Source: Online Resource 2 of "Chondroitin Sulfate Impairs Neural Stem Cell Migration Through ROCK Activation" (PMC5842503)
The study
The authors culture neural stem cells from the subventricular zone of adult C57BL/6 mice and test how chondroitin sulfate (CS), a sugar chain of glial scar proteoglycans, affects their migration, protrusions and adhesions, and what RhoA/ROCK signalling does in this.

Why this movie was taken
It is one of a pair (Online Resources 1 and 2) comparing single cells on laminin alone with cells on laminin + CS. The caption does not say which is which; from the file order this one is probably laminin + CS, but that is unsure. Neurospheres were dissociated, and single cells were plated on coated glass-bottom dishes and left 20 min to adhere. Imaging is phase contrast, ×10 objective, 37 °C, one frame every 5 min for 18 h; no fluorescent marker. Coloured dots, numbers and lines are overlays from individual cell tracking in ImageJ: each colour is one tracked cell and its path, not a stain. Single panel; no clock or scale bar is visible in the frames seen.

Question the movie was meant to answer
How far, how fast and along what paths do individual cells move on this substrate over 18 h?

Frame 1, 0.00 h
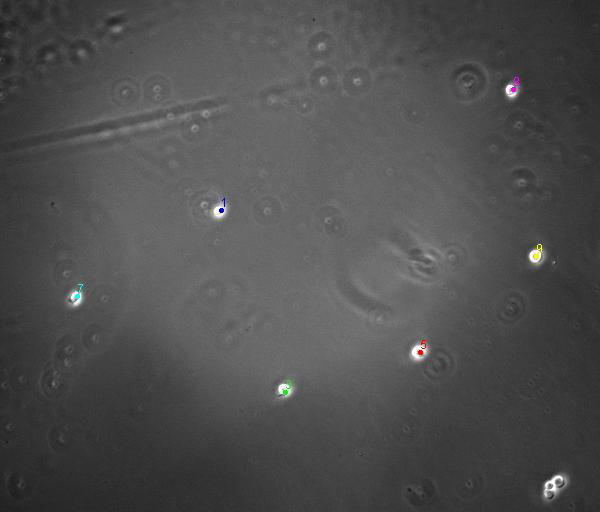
These are neural stem cells from the adult mouse subventricular zone, taken out of their neurospheres and set down singly, so each must move using only its own adhesions and cytoskeleton. Normally such a cell grips laminin through integrins, pushes out actin-driven protrusions, anchors them with new adhesions, then pulls its body forward with myosin while releasing the rear. RhoA, acting through ROCK, sets that contractility: too little leaves the rear stuck, while too much collapses protrusions. In other neural cells, chondroitin sulfate chains act through receptors such as PTPσ and can raise RhoA activity and weaken integrin adhesion. The experiment asks how this changes the speed, reach and direction of migration, although whether this dish carries CS is only probable.

At the start, the six tracked cells are compact and strongly phase-bright, which means they are still thick and rounded, with little spread lamella. None shows a clear long process, though cells this small could hide fine ones at ×10. That fits cells only about 20 min after plating, which have probably attached but not yet built a front and rear. They lie far apart, so early movement should owe little to contact with neighbours. An untracked cluster of small round bodies may be cells that stayed together or are dying.

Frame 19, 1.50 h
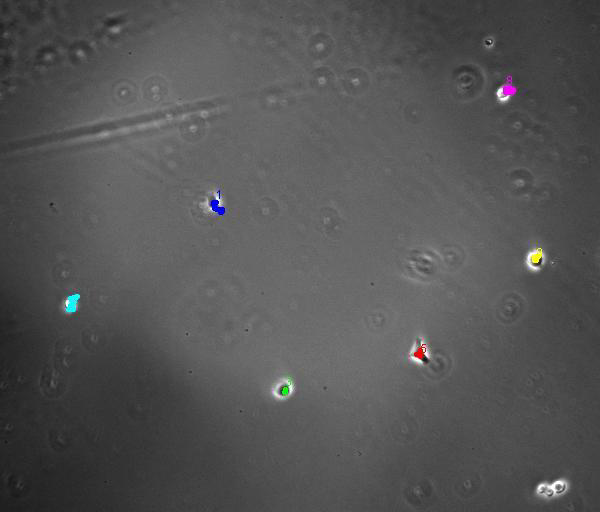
The cells are moving from attachment to spreading, at different rates, and have hardly begun to travel. Cell 5 shows it best: round until about 0.5 h, it then becomes angular, and by 1.5 h it is a triangle with short processes pointing away from the body in different directions, while its centre stays almost in place. Actin is probably pushing out these processes and integrins anchoring them, but with competing fronts and no clear rear, traction would largely cancel.

Cell 1 loses much of its bright halo, so it has probably flattened, and from about 0.75 h its body shifts by roughly one cell width. Cells 7 and 8 make similarly small shifts, while cell 9 and the remaining tracked cell stay compact and nearly stationary. Slow adhesion building or high RhoA/ROCK contractility could keep them round; shape alone cannot separate these, or reveal CS. The untracked cluster rearranges from a triangle into a row, so its members are not rigidly fixed to the substrate.

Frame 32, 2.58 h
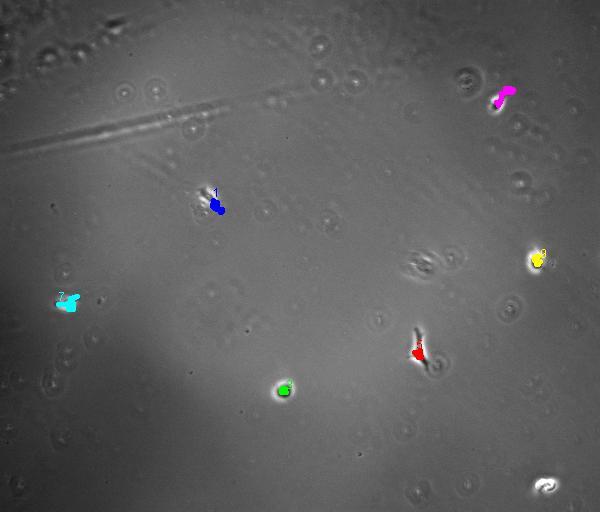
Some cells are now turning protrusion into movement, which means they are beginning to polarise. Cell 7 shows the sequence: it stays compact until about 2.0 h, puts out a process on one side by 2.25 h, lengthens it by 2.42 h, and by 2.58 h its tracked centre has jumped that way by nearly a cell width. The process probably gripped the laminin and actomyosin then pulled the body after it, so this cell can both anchor a front and release its rear. Cell 8 elongates along its path and advances about a cell width, mostly by 2.0 h, then slows.

Cell 5 resolves its triangle into a spindle with two opposed processes, the one pointing away from the green-tracked cell growing longest, yet its body barely moves. Both ends probably still hold, so pulling stretches it. Cell 1 extends beyond its track without clear translocation.

Cell 9 and the green-tracked cell remain rounded and nearly in place, so the delay differs between cells sharing one substrate and cannot be blamed on CS alone.

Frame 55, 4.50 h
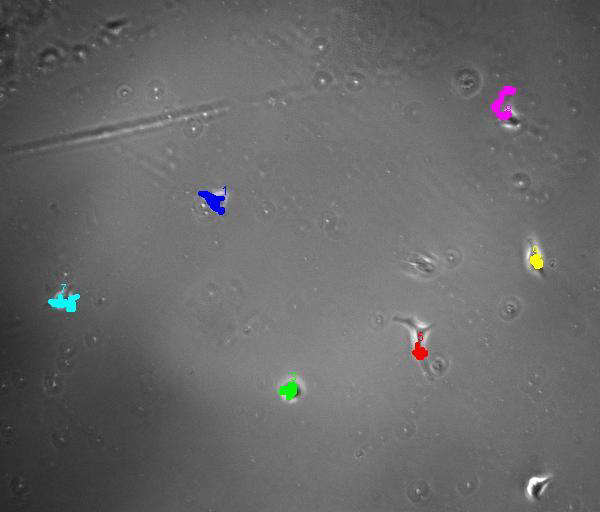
The cells can now build fronts, but they do not keep them, so motion turns back on itself rather than adding up to distance. Cell 1 moves about a cell width one way until 3.83 h, then returns by 4.50 h; cell 7 advances until about 3.5 h and by 3.8 h has given back most of a cell width, which is nearly all it had gained since 3.0 h. Cell 8 bends its path into a hook and then heads off at a sharp angle. Their polarity axis is probably short-lived, with one protrusion losing grip as another forms.

Cell 5 splits its leading process from about 3.8 h into a fork, one arm much longer, while its rear process stays out and its body barely advances. Actin is probably pushing two competing fronts against a rear still anchored.

Cell 9 ends its delay, becoming a spindle with opposite tips but little displacement; the green-tracked cell stays compact and shifts only slightly. The untracked cluster closes up until it looks like one body, round and hardly wider than a single cell at 3.25 h, and then grows pointed ends. Dying fragments therefore seem less likely, though cells stacked on each other could look like this.

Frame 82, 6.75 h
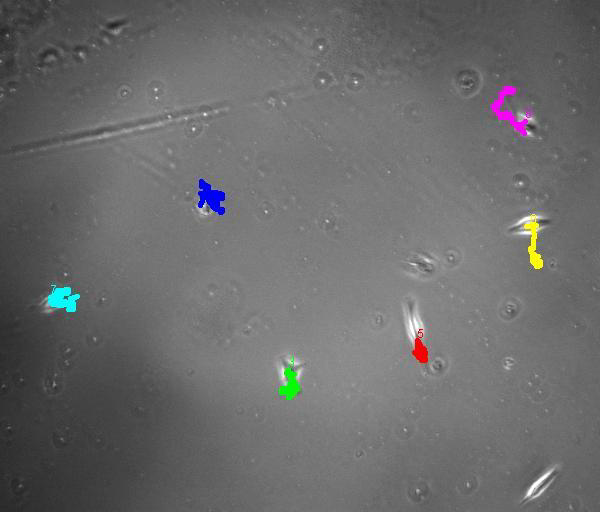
The slower cells can now complete a crawling cycle, so their earlier delay was not an inability to release the substrate. Cell 9 extends one end of its spindle by 5.25 h, then its body shifts that way and the old rear disappears. By 6.00 h it is a compact, very bright ball about one to two cell widths along, and by 6.75 h it has respread as a spindle at right angles to its path. Myosin contraction probably pulled it forward and off most of its adhesions, erasing its polarity axis. I see no division, so mitotic rounding is less likely.

Cell 5 loses its fork by 5.67 h, keeps one straight front and by 6.75 h moves its bright body into it as the rear process withdraws. The green-tracked cell sprouts processes by 5.67 h and advances about a cell width.

Cell 8 holds one heading until about 6 h, so short-lived polarity is not universal, whereas cells 1 and 7 keep doubling back. The untracked cell becomes a long spindle but stays put: elongation alone does not produce travel.

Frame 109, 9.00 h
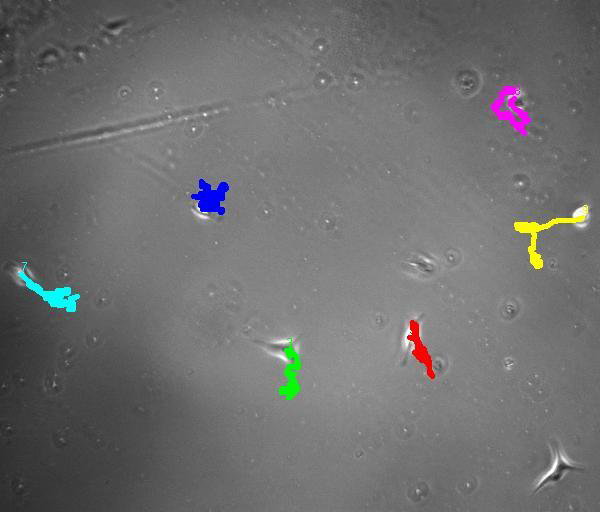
The cells now store tension slowly and release it quickly, so travel comes in jumps. Cell 9 stretches into a very long, thin spindle until 8.25 h while its centre only wavers. By 8.67 h its trailing end has detached and its bright body has shifted toward the other tip, and by 9.00 h it is a compact ball farther on. This repeats its earlier cycle at right angles to the first path, so rounding again probably reflects contractile recoil after rear adhesions fail, with polarity then reset.

Cell 7 stops doubling back and makes a directed run after 7.50 h. Cell 8 reverses almost to its start, and cell 5 shuttles along one line: its advance at 6.75 h was temporary. Opposite ends probably take turns as front, perhaps guided by adhesions or matrix left behind. Cell 1 still wanders locally.

The green-tracked cell creeps forward despite a long side process. The untracked spindle forks one end, becoming three-pointed without travelling, so competing anchors probably hold it. Motility clearly works here; its direction is what rarely lasts.

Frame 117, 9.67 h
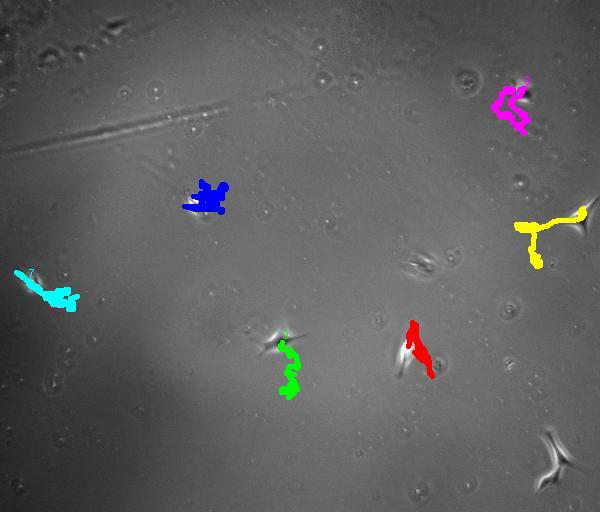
The cells rebuild anchorage quickly after letting go, but the new arrangement often favours no single direction. Cell 9, still a bright ball at 9.08 h, begins to respread by about 9.33 h and has several pointed processes by 9.67 h, while its body stays almost in place. This supports contractile recoil over dying: actin probably drives out several fronts at once, because the last detachment erased its axis.

The green-tracked cell, which can now be read as cell 3, grows a process opposite its long side arm, clear from about 9.1 h. The older arm then shortens as the body shifts only slightly, as if the new anchor is taking over the load.

Cell 7 ends its run at about 9.4 h and backs up by roughly a cell width. Cell 5 loses its upper process and its bright body slides down into the opposite one, which lies beside its old line, on the side toward cell 3, so it is leaving that line rather than retracing it. Cell 1's sideways excursion is brief. The untracked cell broadens two arm ends, probably enlarging its grip, without clear travel.

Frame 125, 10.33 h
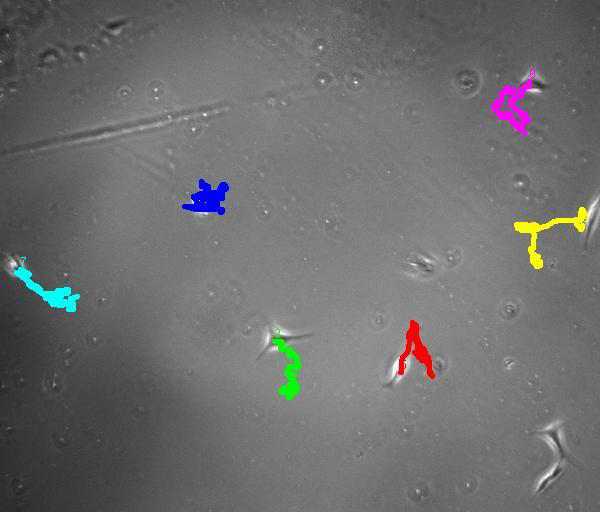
Some cells now hold one front long enough to turn protrusion into travel. Cell 5 shows it best: its body follows a single leading process in small, fairly even steps, without the long stretch and snap seen in cell 9. Adhesion turnover at front and rear is probably better matched here, and its path now clearly diverges from the old line.

Cell 9 resolves its several points into a spindle by 10.25 h, losing the process facing its old path. Its new axis lies across that path, which supports polarity being rebuilt after recoil rather than remembered. Cell 7 resumes its outward heading from about 10.25 h, so its reversal was brief.

Cell 3 keeps opposed processes and shifts only slightly, while cell 1 stays local. The untracked cell splits one arm end into two diverging tips, and another arm thickens, without net travel; it could be two joined cells.

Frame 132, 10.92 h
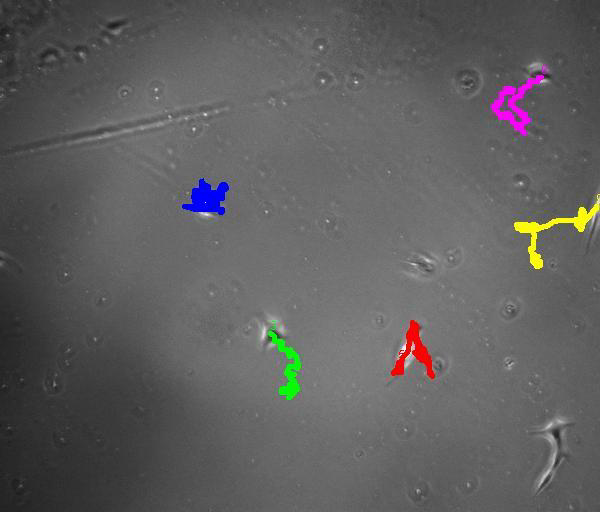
Letting go of a side anchor now frees some cells to move, while a chosen front still fails in others. Cell 3 keeps the long arm that points toward cell 5 until 10.50 h, then draws it in to a stub by 10.67 h and loses it by 10.83 h, as its thinner opposite process also withdraws. Its body shifts about half a cell width away from that arm and becomes more compact. This arm is the newer of its two side anchors, the one that had seemed to be taking over the load, so that handover did not last. Myosin probably pulled the body once the grip failed.

Cell 9 follows its rebuilt axis to the field edge, and cell 7 keeps its heading until its track ends. A body with a trailing process lingers there, so cell 7 probably crawled out of view rather than died. Losing runners this way would understate later travel.

Cell 8 advances about a cell width. Cell 5 creeps forward, but a short process shows at its other end from about 10.4 h and its body slides back by 10.92 h, so its single front does not last. Cell 1 stays local. The untracked cell shortens a side arm and smooths into one curve without travelling.

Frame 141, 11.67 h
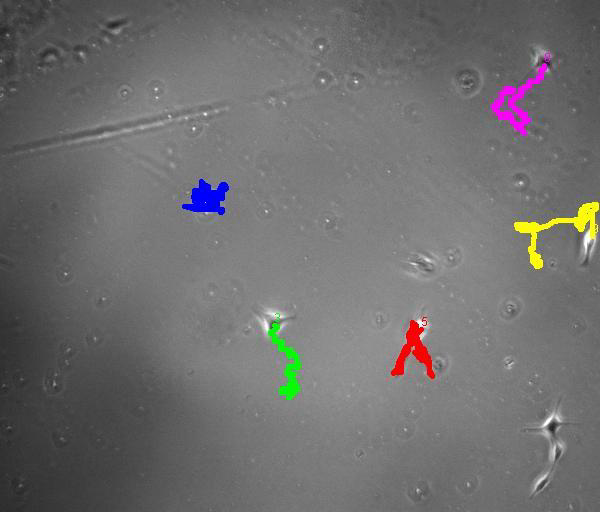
The cells now reverse by turning an old rear into a new front. Cell 5 already had a short process past the bend of its path; its body runs back up to it by 11.33 h, extends it further by 11.42 h and by 11.67 h has moved beyond its old turning point. Its former leading process shrinks to a stub that still shows at 11.67 h, so that end has probably lost most of its load without being fully released.

Cell 9 wavers at the field edge until about 11.4 h. Its bright body then slides into the process it had been trailing, probably because that anchor was still holding when traction at the other end failed.

Cell 3 respreads into several pointed processes and creeps forward; cell 8 advances nearly a cell width and cell 1 stays local. The body left at cell 7's exit largely disappears, supporting crawling out of view.

The untracked cell narrows between distinct swellings, the upper one becoming a four-pointed star. Joined cells look likely; I see no rounding to suggest division, though one contracting cell could also bead this way.

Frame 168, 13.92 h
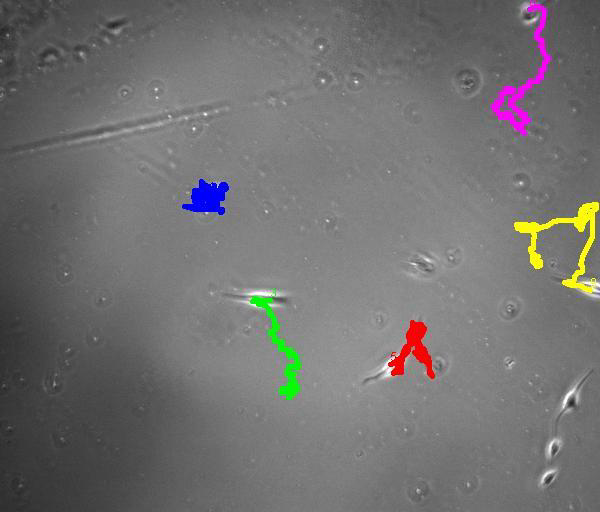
The cells are giving up shared or competing anchors, and the untracked group shows this by stretching apart. Its upper member loses points of its star, becomes a spindle by 12.42 h, drops its last side arm by 13.17 h and crawls away, drawing out a thin, curved tail that still reaches the middle swelling at 13.92 h. Three distinct swellings are visible, the lower two touching briefly near 13.4 h and then parting again. They may be the original clustered cells, held back by each other's adhesion, but one cell drawn into beads cannot be excluded.

Cell 5 again reverses: with processes at both ends by 12.00 h, it slides back down one arm of its path, then pushes past its end. That lower process had probably never fully let go.

Cell 9 turns at right angles through a three-pointed stage at 12.42 h, without becoming a ball. Cell 8 runs steadily to the field edge, then rounds, from recoil or possibly approaching division. Cell 3 advances, then stalls as a spindle across its path; cell 1 stays local.

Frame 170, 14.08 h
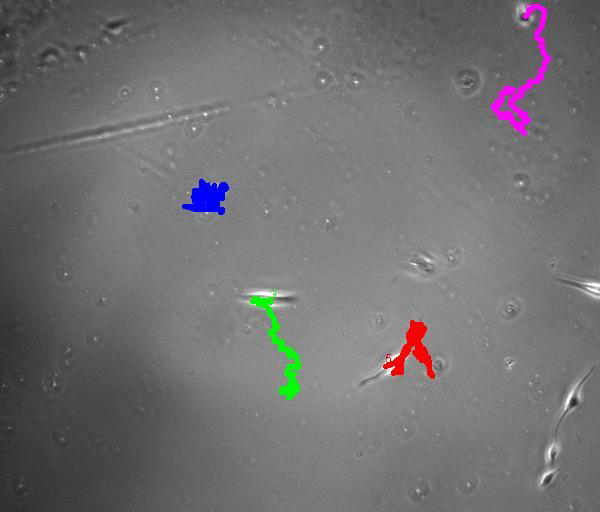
The cells are shifting load between their ends rather than starting new directions, and ten minutes allows only small steps. Cell 3 shortens the process on one side of its spindle while the opposite tip and body edge slightly the other way. One anchor is probably slipping as the other takes the tension, across the path it climbed earlier. Cell 5 creeps a fraction of a cell width along its single leading process, continuing its latest run.

Cell 9's track ends at 14.08 h, but its trailing processes and part of its bright body remain at the field edge, so it is leaving view alive, the second runner lost this way. Cell 8 stays rounded yet edges back from the border, with no cleavage furrow, so recoil still fits better than division.

In the untracked group, the upper cell's tail still reaches the middle body, which looks more drawn out and closer to the lowest one. Tension probably still passes along the chain.

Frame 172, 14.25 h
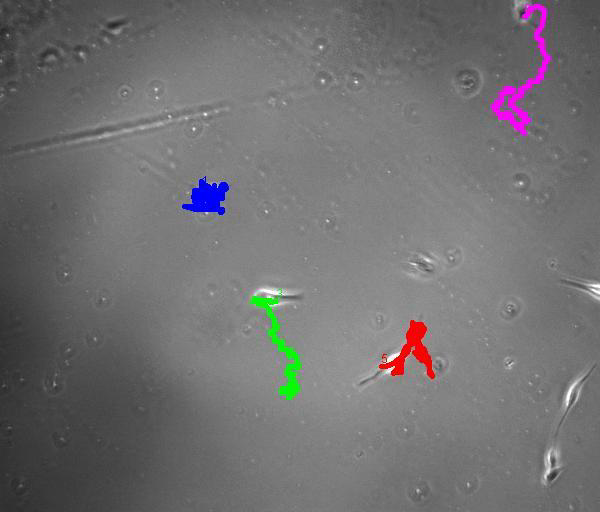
Cell 3 finishes shifting its load to one end and becomes a one-fronted cell. The process that was shortening has withdrawn completely by 14.25 h, leaving a smooth, blunt rear, while the opposite process stays extended and the body edges slightly toward it. That supports my reading that one anchor was slipping as the other took the tension. Because the rear drew in over at least ten minutes and the body did not round up, its adhesions probably gave way gradually, unlike the abrupt recoil of cell 9.

Cell 5 creeps along its leading process, whose tip hardly advances, so its body is being drawn into an existing anchor. Cell 8 slips back toward the field edge, still bright and compact, with no furrow.

In the untracked group, the two lower bodies close most of the gap between them, while the upper cell's tail stays attached. Contraction or adhesion between the lower pair could explain this. Cell 1 stays local.

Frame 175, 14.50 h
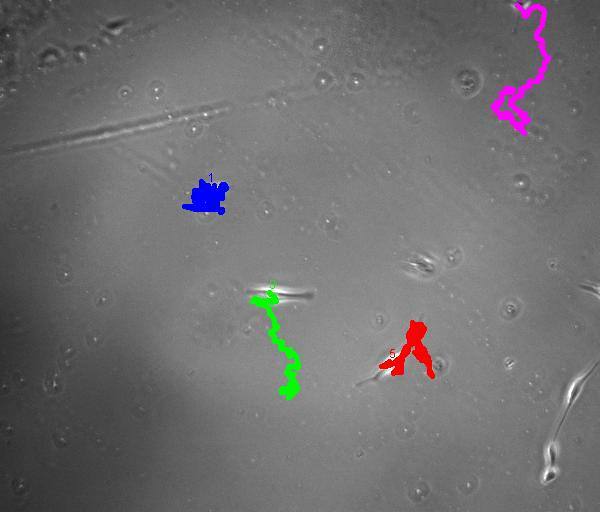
Cell 3 is pulling itself out at both ends again, so its single front was brief. The blunt rear sharpens into a short point by 14.42 h and a thin tip by 14.50 h, while the opposite process also lengthens and the body slims. Actin is probably rebuilding a foothold at the end just given up, in about ten minutes, so withdrawing the rear did not commit the cell to a direction.

Cell 5's body slips back slightly although its leading process reaches a little farther and thins. The front is therefore extending without drawing the body along, perhaps because its grip is weak or the rear pulls harder.

Most of cell 8 slides out across the field edge, trailing a thin process, while part of its bright body stays in view; the remains of cell 9 withdraw the same way, and both look like living cells crawling out. The upper untracked cell extends its front to the edge but stays tethered by its tail. Cell 1 remains local.

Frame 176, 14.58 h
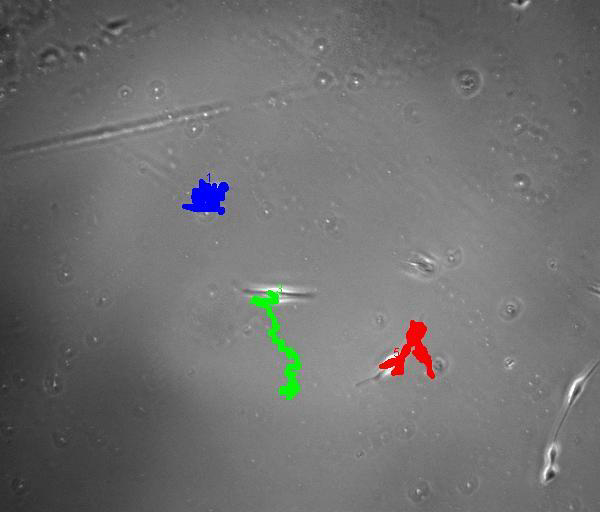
The three cells still being followed are mostly adjusting tension in place. Cell 3 stretches further: the tip on the side away from cell 5 reaches a little farther while the opposite end holds and the body edges toward it. Actin is probably still extending the newer end while the older anchor carries more of the load. Cell 5's body slips back again by a fraction of a cell width, yet its leading tip stays put. The front therefore keeps some grip, and the pull toward the rear is probably stronger.

Cell 8's track ends while a bright part of its body remains at the field border. It is the third runner lost after cells 7 and 9, and the remaining tracks now over-represent cells that double back or stay local. Cell 9's last processes withdraw farther across the edge. Cell 1 and the tethered untracked group barely change.

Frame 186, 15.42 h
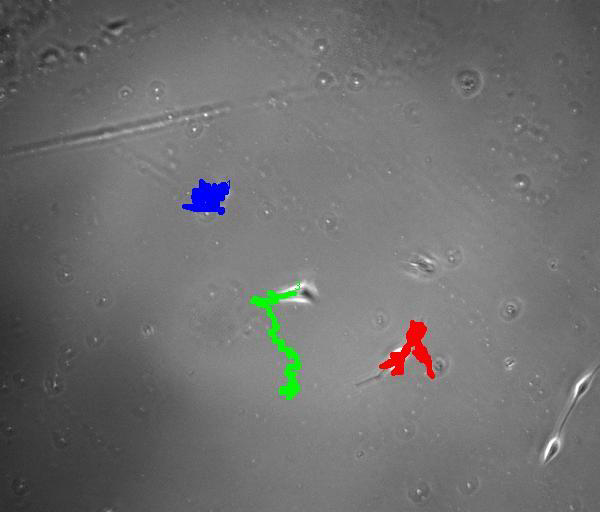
Cell 3 settles its tug-of-war in favour of the older anchor, on the side toward cell 5. Its body slides most of a cell width that way by 15.00 h and then slows, while that tip holds nearly in place. The newer opposite end shortens, and by 15.42 h the cell is compact with a broad, angular front. Myosin probably pulled the body into a firm anchor as the newer foothold slipped; the broadened front may be actin spreading there.

Cell 5's body backs up its path while its extended lower process stays put. A process past the upper bend grows out by about 15.2 h and has mostly withdrawn by 15.42 h, so this end is probing rather than yet committing the cell to another reversal. Cell 1 shifts only locally.

In the untracked group, the lower two swellings become one smooth spindle that moves toward the tethered upper cell. They could be one beaded cell drawing together or two cells pressed against each other; the outline cannot separate these. The last visible parts of cells 8 and 9 leave the field.

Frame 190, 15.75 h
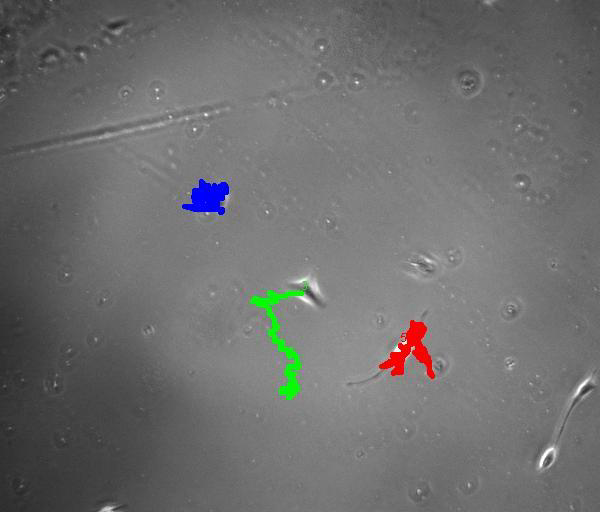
Cell 3's broad front is resolving into separate points, so the spreading I noted at 15.42 h is turning into a choice between fronts. The cell becomes three-pointed: the arm on the side toward cell 5 lengthens steadily, a shorter point persists beside it, and the trailing end draws in as the body edges forward by a fraction of a cell width. Actin is probably concentrating at the corners that grip best while myosin pulls the rear up.

Cell 5 extends at both ends instead of reversing. Its lower process grows longer, thinner and curved, and a process past the upper bend is clear by 15.67 h, while the body hardly moves. The lower end is still growing, not merely gripping, so opposed traction probably cancels.

The lower untracked cell becomes rounder and slips back from its upper partner, but their thin link persists, so the approach I noted did not last. Cell 1 stays local. Bright bodies appear at two field edges and may be cells crawling in.

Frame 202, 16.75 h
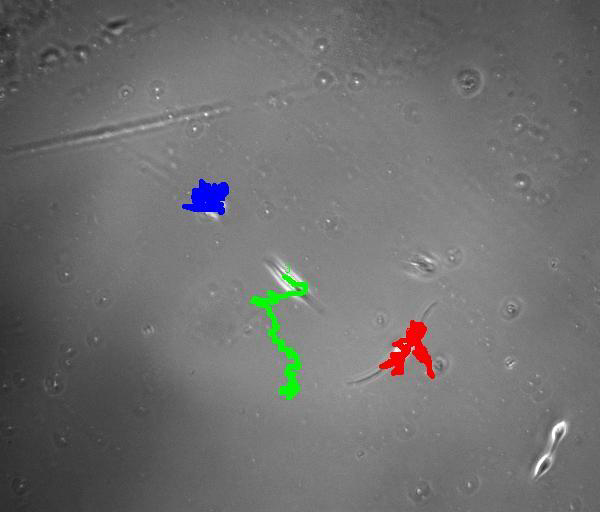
Cell 3 reverses by rebuilding its rear as a front, so the arm toward cell 5 does not win. By 16.08 h the trailing end has spread and split, and by 16.25 h it is a broad, rounded front. The body shifts about half a cell width that way, then the front narrows and lengthens into a long, ridged spindle by 16.75 h. The arm toward cell 5 becomes a thin tail, holding on without steering. Actin probably spread at the old rear before myosin drew the body in.

Cell 5 lengthens its upper process while its lower tip stays put and its body barely moves, as expected if opposed pulls still cancel.

The upper untracked body loses its foothold at the field edge by 15.92 h and is drawn back, roughly halving its distance from its partner as the link thickens. Contraction through a firm join fits; one beaded cell is also possible. Cell 1 protrudes beyond its track but stays local. The bodies at the field edges withdraw without entering.

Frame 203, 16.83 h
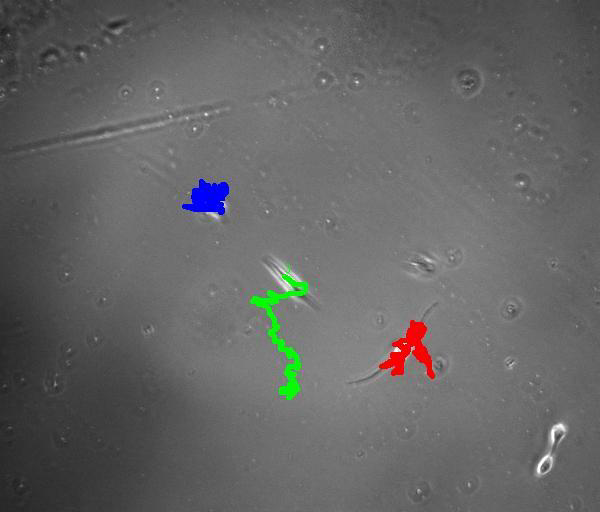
Cell 3 keeps the front it rebuilt at its old rear, but advances only a little in five minutes. The leading end reaches slightly farther away from cell 5, while the thin tail on the opposite side draws in by a similar small amount, so the long spindle shifts along its own axis almost unchanged in length. Front extension and rear release are probably matched here, without the stretch and recoil seen in cell 9.

Cell 5 holds both long processes with their tips in place and its body hardly moving, which still fits balanced traction from two firm anchors.

In the untracked pair, the lower body loses its pointed outer end and becomes rounder, while the link to the upper body persists. Its outer foothold has probably slipped, leaving contraction to round that end; no cleavage furrow is clear, and the existing neck predates the rounding. Cell 1 stays local.

